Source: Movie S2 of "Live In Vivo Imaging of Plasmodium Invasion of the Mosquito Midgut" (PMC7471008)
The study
The authors mount whole, live, blood-fed Anopheles gambiae females (head, wings and legs removed) and image the midgut through the cuticle by confocal microscopy, to follow Plasmodium berghei ookinetes (the motile parasite stage) and the response of midgut cells.

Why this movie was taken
It is one of several example recordings of individual ookinetes, used with tracking to describe their behaviour. Mosquitoes were fed CFDA-SE, a live-cell dye labelling midgut epithelial cells (green), then fed on a mouse infected with P. berghei expressing mCherry (red). Top panel: XY view; bottom panel: XZ view (depth is vertical). The frames do not label which side is lumen and which is basal. Imaging of this kind began about 22 h after the infected blood meal, with z-stacks at 1 µm steps; the methods state 30 s between stacks. The printed clock (h:min:s) runs from 00:01:00 to 05:59:00 over about 173 frames, roughly 2 min per frame if evenly spaced, which does not match the stated interval. Scale bar 5 µm.

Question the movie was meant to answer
How does an ookinete move over time, and where is it relative to the midgut epithelium?

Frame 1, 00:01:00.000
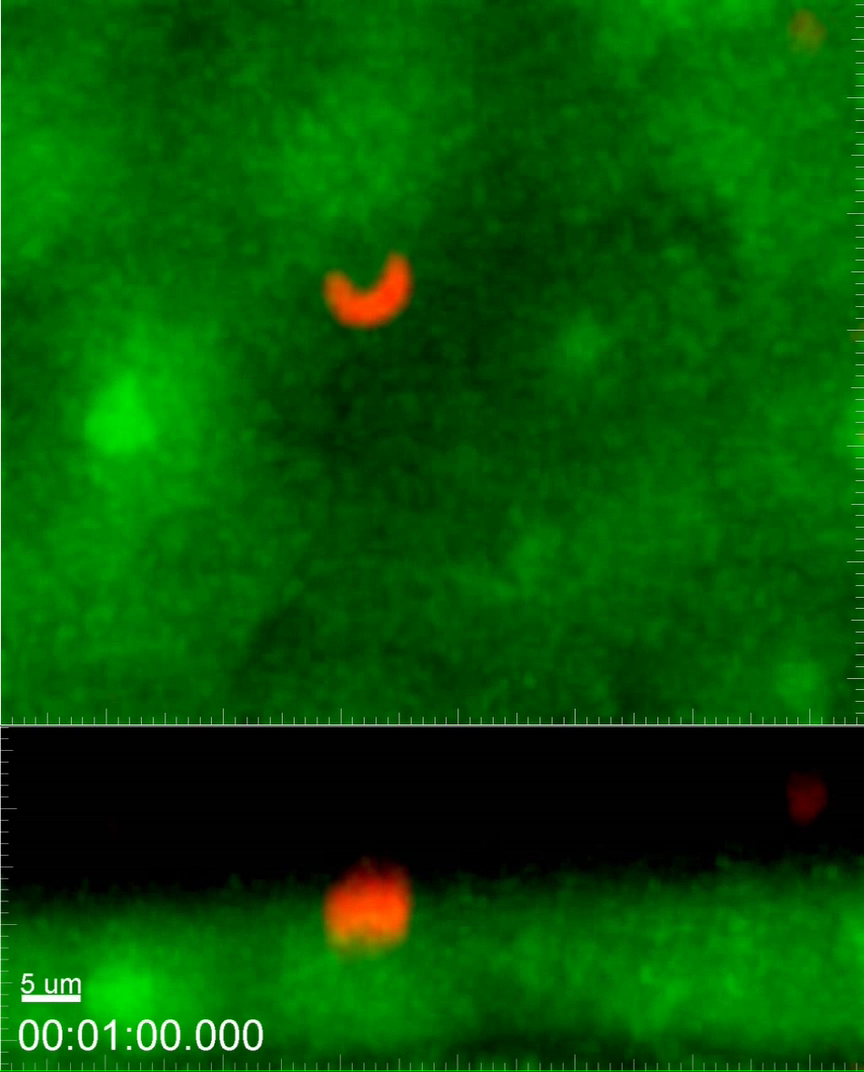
A *Plasmodium berghei* ookinete lies within or against one face of the mosquito's midgut epithelium, the single cell layer it must cross to leave the blood meal. From other work, ookinetes glide on an actin-myosin motor beneath their membrane, which pulls secreted adhesins rearward; they enter midgut cells from the lumen, traverse them and stop beneath the basal lamina to become oocysts. Invaded cells are often damaged and expelled into the lumen. This recording asks how the parasite travels and at what depth.

The mCherry-expressing parasite is bent into a tight crescent about 8 µm across, the typical ookinete form and a bend compatible with turning, though one frame cannot show motion. In depth, most of its body overlaps the CFDA-labelled layer while its top reaches the unlabelled space. The depth view sums the full width of the tissue, so it could be inside a cell, between cells, pressed into the surface or merely beside taller cells. Neither face is marked here, but in this study's recordings with the same layout a parasite reported to stay in the lumen sits on this unlabelled side, and an invading one enters from it. This ookinete is therefore probably at the luminal face, before or early in entry.

The epithelium is a continuous sheet with uneven dye, including one bright patch, perhaps a more heavily loaded cell; no damage is evident around the ookinete. A fainter, rounded mCherry body lies off the sheet, possibly another parasite.

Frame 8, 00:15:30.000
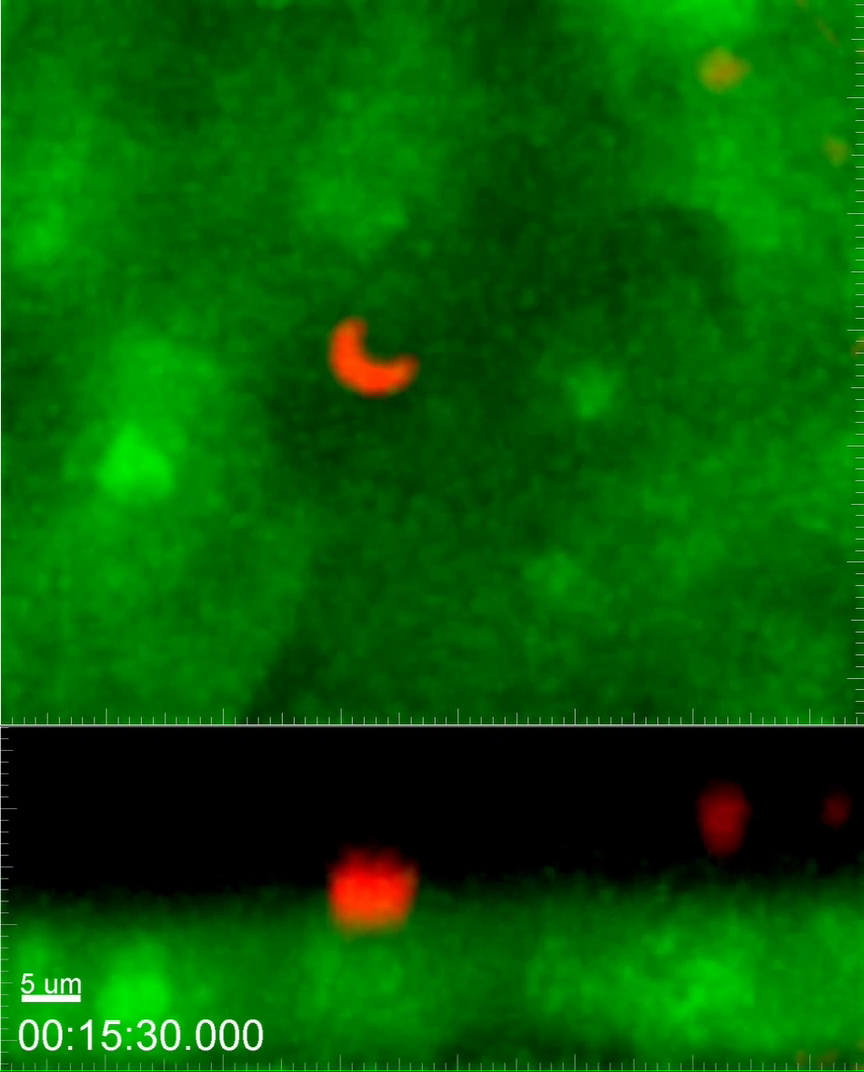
The ookinete is gliding in tight circles almost in place. Its crescent keeps its curvature while its open side turns from one direction to another and comes back to similar headings, yet once the shared drift of the dye landmarks is discounted, it has advanced only 1–2 µm. So the bend in the first frame did go with turning. Sampling is too sparse to give the sense or rate of rotation. *P. berghei* ookinetes in dissected midguts show similar "stationary rotation"; here the actin-myosin motor is probably driving a rigid, curved body around its own arc.

The parasite also sits shallower, roughly 2 µm closer to the unlabelled side, with less overlap with CFDA-labelled cytoplasm. It may be working out onto that face, or circling along it. This weakens the idea that it is deeply embedded, but does not tell entry from exit.

The epithelium shows no sign of extrusion. Two mCherry bodies now lie off the sheet, drifting independently of it, so they are probably not anchored to these cells.

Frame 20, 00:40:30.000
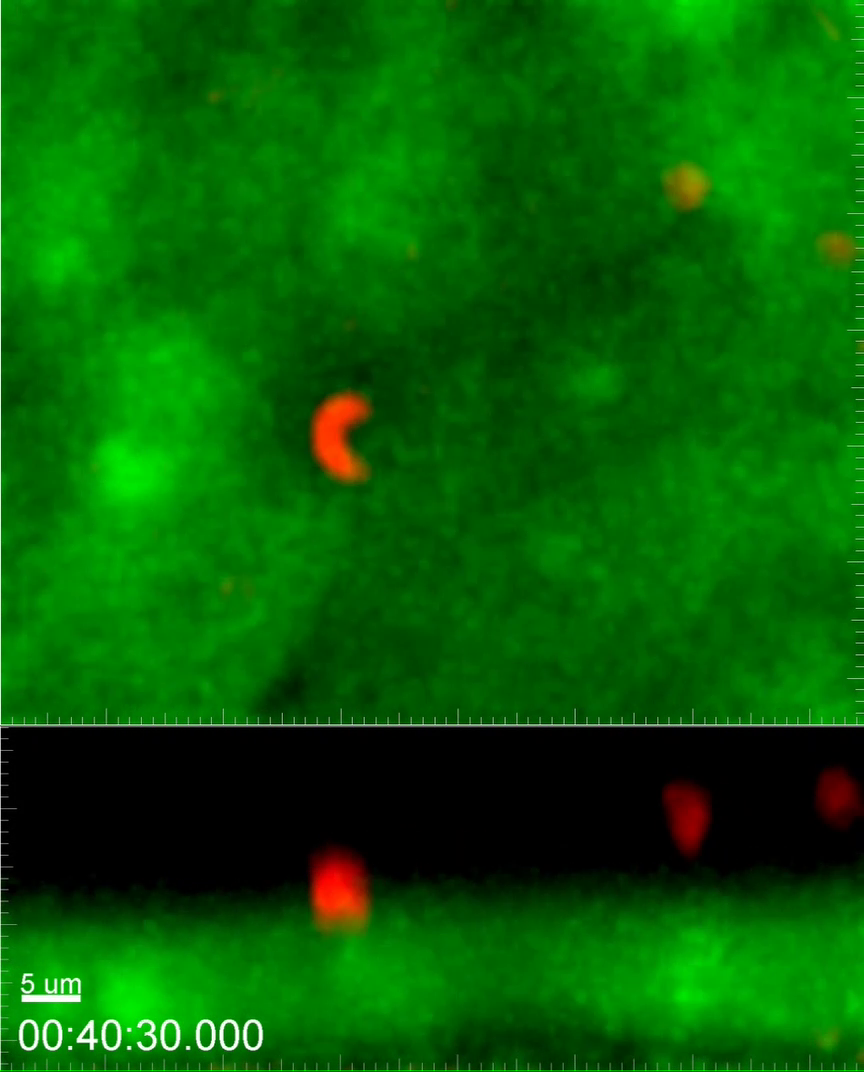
The ookinete is still circling, but more slowly, and its turning now reads as clockwise. Between about 00:17 and 00:26 its open side swung roughly 110–140° every two minutes; from then to 00:40 the steps averaged 60°, about one turn in 12 minutes. Hidden whole turns would have to match the imaging interval. In gel, ookinetes loop in about 1.6 minutes (PMC4286792). The curvature has not changed, so motor force or grip has probably weakened rather than the cell's shape.

The orbit itself has shifted: over 25 minutes its centre moved steadily by 7–8 µm, while the main dye landmarks in the epithelium stayed within 1–2 µm. The parasite is therefore sliding relative to those cells. That shift may not be directed gliding. Both off-sheet mCherry bodies moved in roughly the same direction by 8–10 µm, suggesting that an overlying layer or fluid, probably luminal material, is slipping over the epithelium and carrying the ookinete along. Active drift that happens to match is still possible.

Depth has no net change: the body still straddles the dye boundary, briefly tilting with one end deeper, without sustained penetration. The epithelium shows no sign of extrusion.

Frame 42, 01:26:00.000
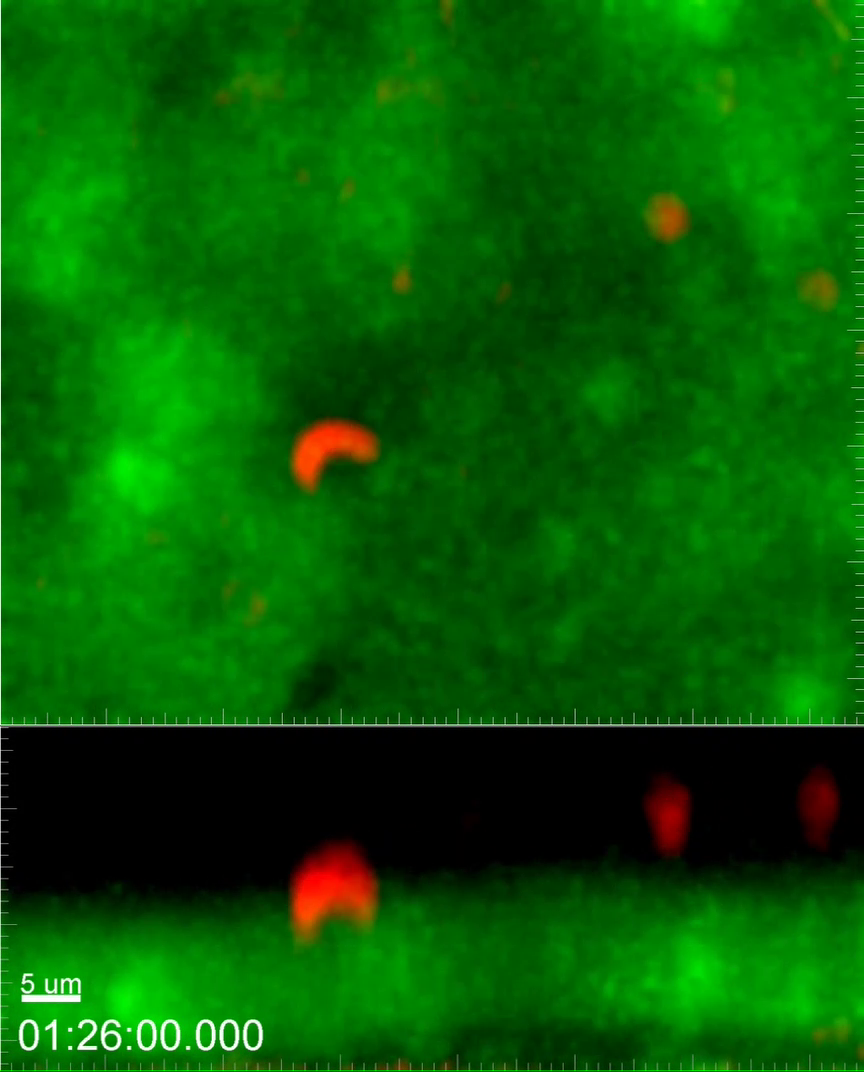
The ookinete keeps circling clockwise in fits and starts, and its sideways shift has mostly stopped. It made about three turns in 45 minutes, alternating stretches of only 13–26° per two minutes with swings of 100° or more, as if its grip repeatedly caught and released; that cause is a guess. Its orbit centre and both off-sheet mCherry bodies moved together by about 3–4 µm, nearly all before 01:05, then stayed almost level for the last 20 minutes. Turning thus outlasted the travel, which favours passive carriage by whatever it grips, with a motor still working. Some dye landmarks crept slightly the other way, consistent with an overlying layer and the epithelium slipping past each other, perhaps through gut movement or settling.

The depth view suggests the orbit is inclined to the surface. Whichever part of the parasite reaches one particular side of the circle lies deepest: now both tips dip into the CFDA-labelled layer while the mid-body stands higher. The earlier "brief tilt" was therefore probably one phase of this repeated path, not an attempted entry. Average depth has sunk by no more than about 1 µm, and nearby epithelium looks intact.

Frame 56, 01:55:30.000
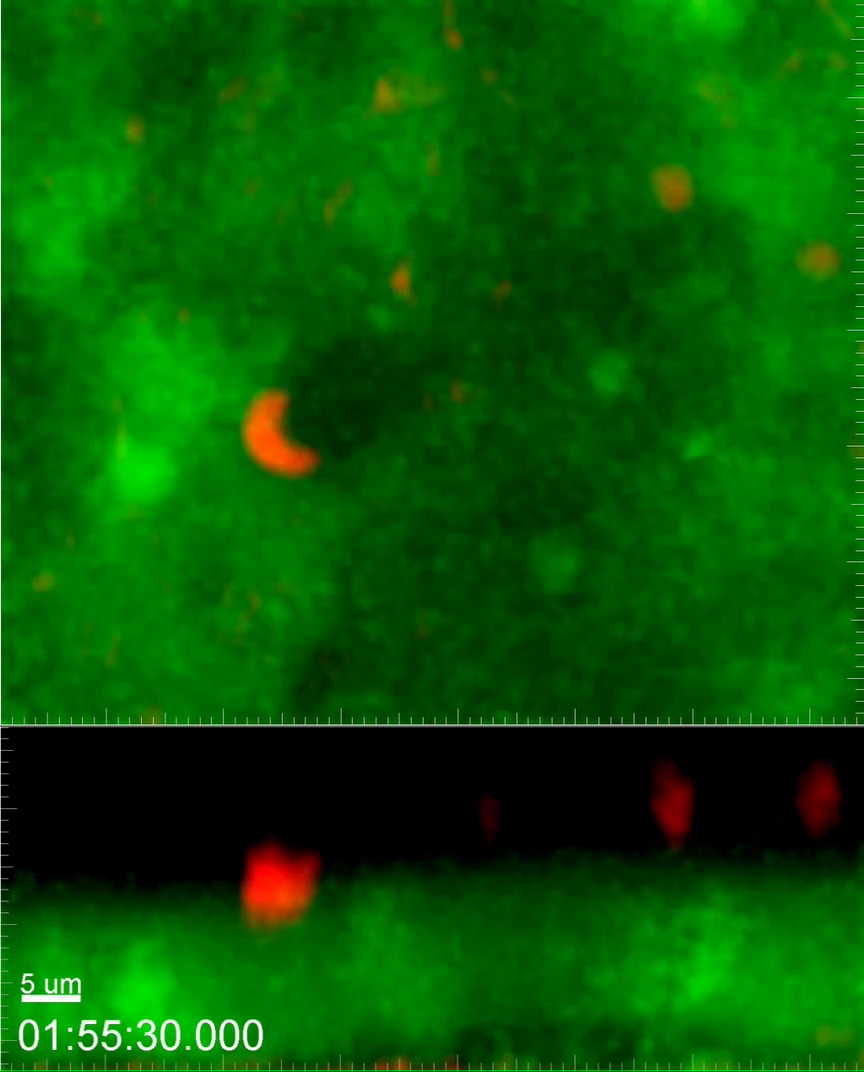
The ookinete keeps circling, and its orbit has started to shift again, this time in a way that shared carriage does not fully explain. Until about 01:51 the centre wandered only about 2 µm. It then moved 3–4 µm within five minutes toward the brightly CFDA-loaded cell region, which stayed put. The off-sheet mCherry bodies moved about 3 µm over the whole interval. Their direction matches only part of the parasite's displacement, so the earlier carriage idea is weakened. The move came over two successive samples rather than as one outlying position; the rest of it may be active gliding, a slipped grip or an off-centre loop.

The open side turned clockwise almost throughout, about one and three-quarter turns in half an hour, pausing near 01:35 before moving on.

The inclined orbit gained support: at 01:45 the tips again lay deep, and when the crescent faced the opposite way its middle was deeper. The final pose fits less neatly, so the tilt may be changing. The parasite still straddles the dye boundary, without penetration or visible epithelial extrusion.

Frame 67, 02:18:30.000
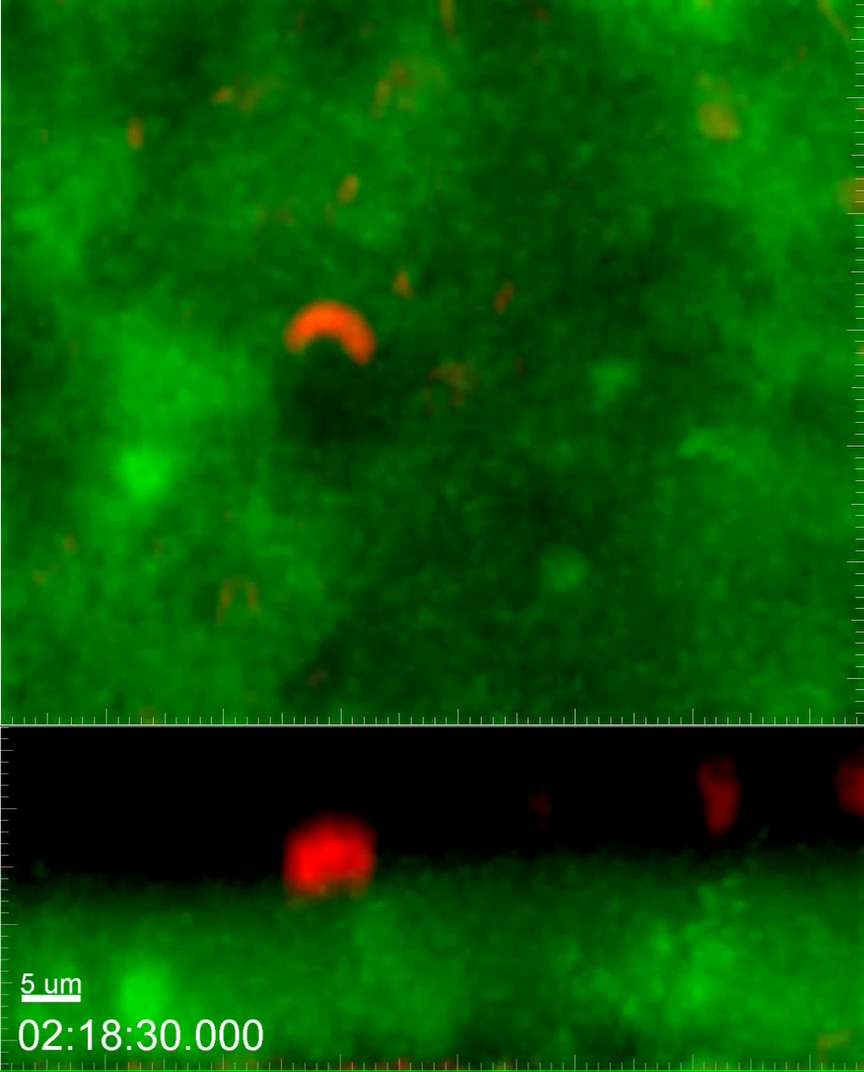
The ookinete keeps circling while its orbit is carried sideways again and rises out of the CFDA-labelled layer. The orbit centre moved about 7 µm, much of it in the last ten minutes, and the off-sheet mCherry bodies also moved about 7 µm in a similar direction, whereas the main dye landmarks barely shifted. The parasite thus kept pace with bodies that do not touch the epithelium. This restores support for carriage by an overlying layer, although independent gliding is not excluded.

Its headings advanced clockwise at every step, about one and a third turns in 23 minutes. That is consistent with a motor that pulls the rigid crescent one way while gaining little ground itself.

Mean depth is about 2 µm shallower, and poses with similar headings also rose by roughly 1 µm, so phase alone does not explain it. The tips remain deeper than the mid-body, so the inclined orbit persists, contrary to my suspicion of changing tilt. The parasite is probably loosening contact with the cells rather than invading them, most likely on their luminal face.

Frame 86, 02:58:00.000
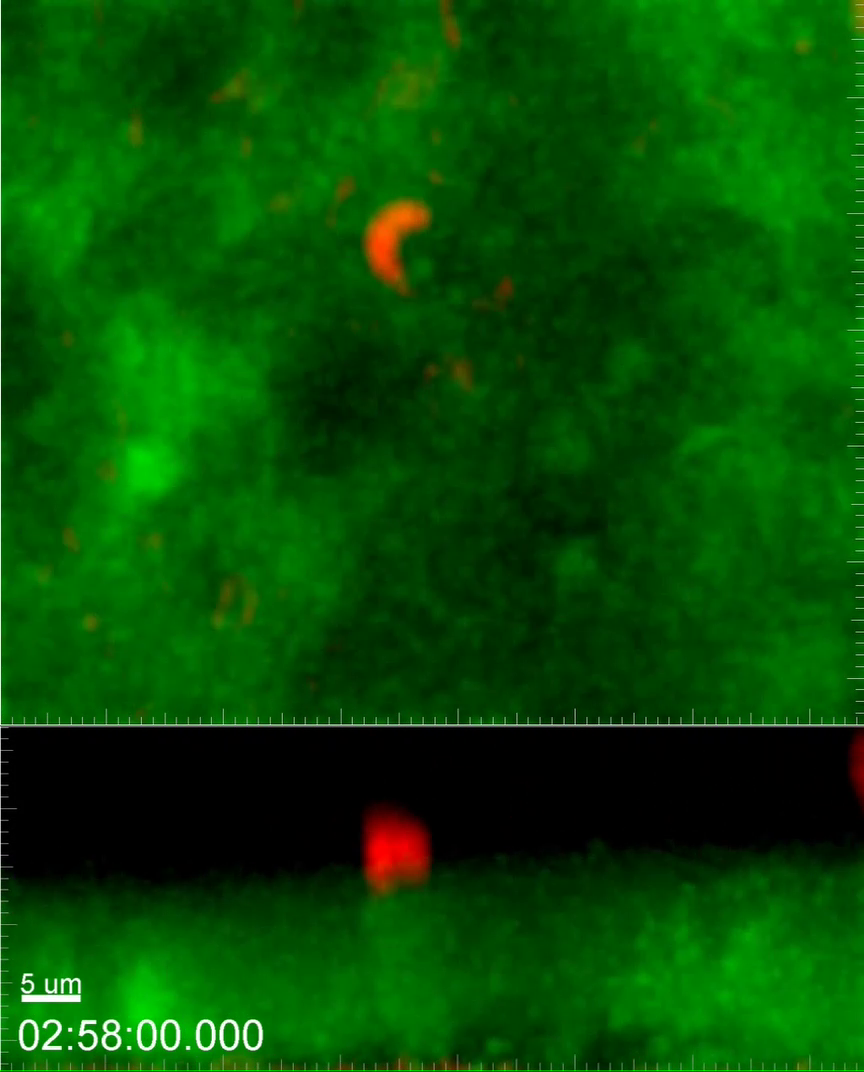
The ookinete keeps circling while being carried across the epithelium, now by its longest distance so far. Its orbit centre moved about 11 µm in 40 minutes, while the main CFDA landmarks shifted only 1–2 µm. The off-sheet mCherry body still in view travelled about 15 µm in a similar direction. The parasite covered about three-quarters of that body's distance, having kept pace with it in the last interval. This fits an overlying material that shears, moving more slowly near the cells; partial slip or some active gliding could also contribute.

The crescent keeps its curvature and turned clockwise at every step, nearly two turns in 40 minutes. The motor probably remains active without producing much net travel itself, though the rate has eased again to about one turn in 22 minutes.

In depth, the rise seen earlier has almost stopped: the parasite still touches the dye boundary, so "loosening contact" was probably too strong. The off-sheet body rose about 2 µm further without it. Tilt remains clear in some poses and weak in others. The ookinete has crossed new epithelial territory without sustained penetration, and no extrusion is visible along its path.

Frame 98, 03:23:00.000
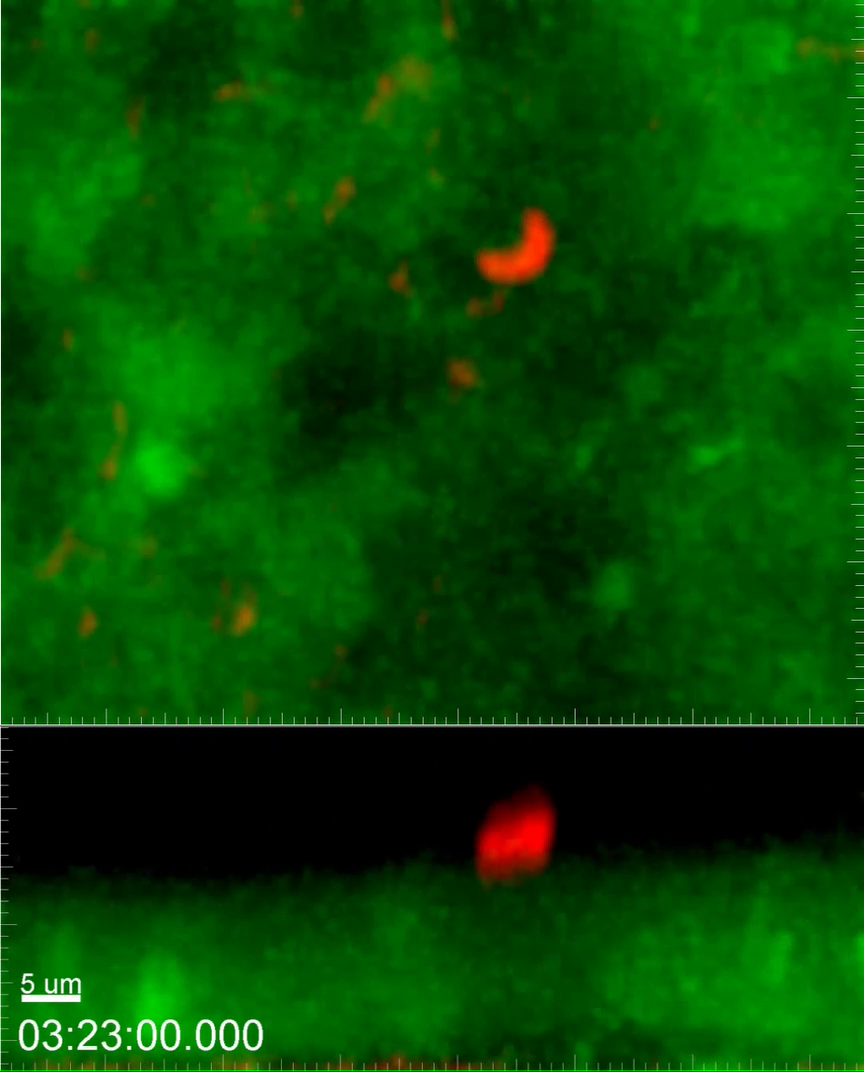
The ookinete's circling has probably slowed almost to a halt. It turned roughly a quarter-circle clockwise in the first four minutes; successive poses then advanced by ever smaller steps, to about 15° in the last. Missed whole turns could mimic this, but would have to match the sampling interval closely. Its crescent stays rigid, so the motor or its grip may have weakened rather than the parasite's shape.

The arc's centre moved about 7 µm, mostly before 03:15, then almost stopped, while the bright CFDA patch shifted only about 1 µm. The off-sheet mCherry body has left view, so shared carriage can no longer be tested. A rounded dye-labelled spot moved 3–4 µm partly the same way, so the labelled tissue does not move uniformly.

The tilt persists. If the turning is clockwise, the deeper tip leads and touches the CFDA boundary. This might be apical engagement with a cell, but there is no penetration or extrusion, and the inclined orbit alone could explain it.

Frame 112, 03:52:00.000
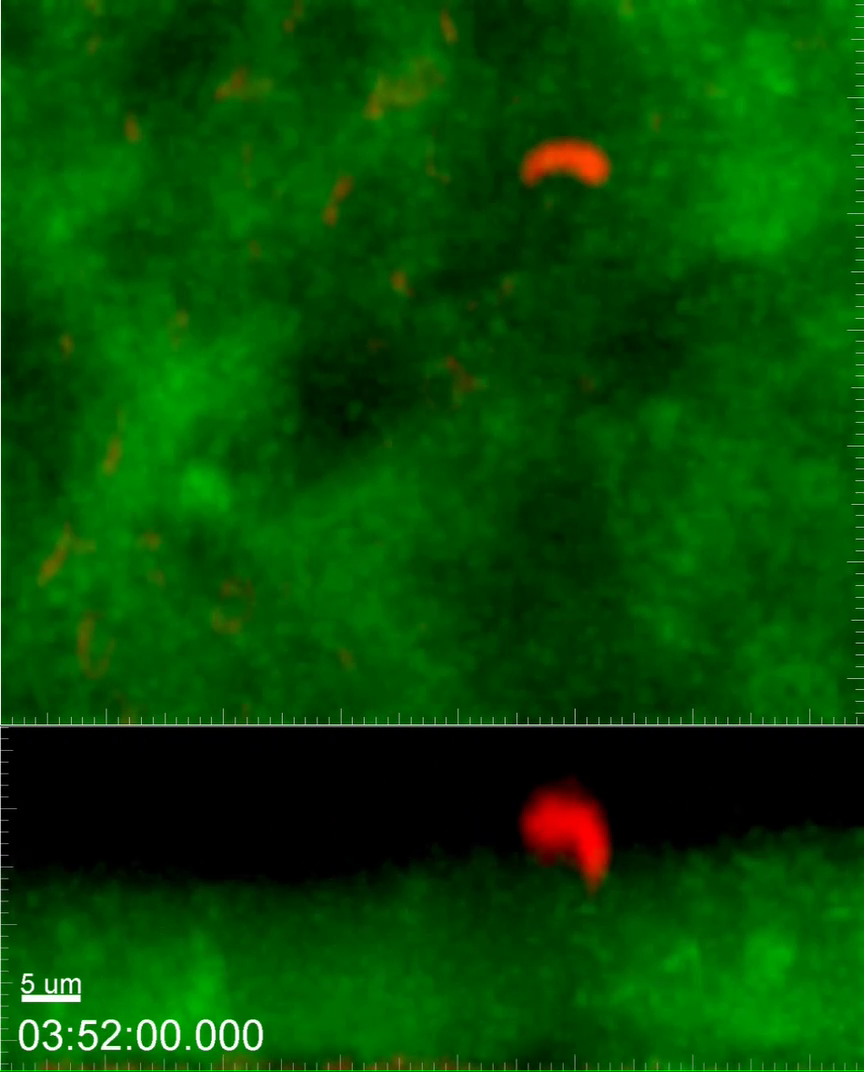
The ookinete turns clockwise in bursts separated by near-stops, extending the slowing seen at 03:23. It turned about 230° net, most of it in two episodes: roughly 85° between 03:27 and 03:31, and 115° between 03:42 and 03:48. Elsewhere it moved by small steps or rocked slightly back. It may be pivoting as its grip catches and releases; steady circling with hidden whole turns fits this stop-and-go pattern poorly.

Its arc's centre moved about 6–7 µm and then stopped by about 03:50. The bright CFDA patch and the rounded dyed spot also moved 4–6 µm, sharing only part of that direction, while dye landmarks elsewhere barely moved. The labelled tissue is therefore probably deforming, perhaps by gut movement, and the ookinete still slides over it.

At 03:48 the turning halted as one tip hooked steeply downward, reaching 1–2 µm below the local dye boundary, and it stayed so at 03:52. This would be the leading tip in clockwise turning, as at 03:23, but it now lies on the opposite side of the arc. That weakens the fixed inclined orbit and favours the apical end pressing on or probing a cell. Axial blur prevents calling it entry, and no extrusion is visible.

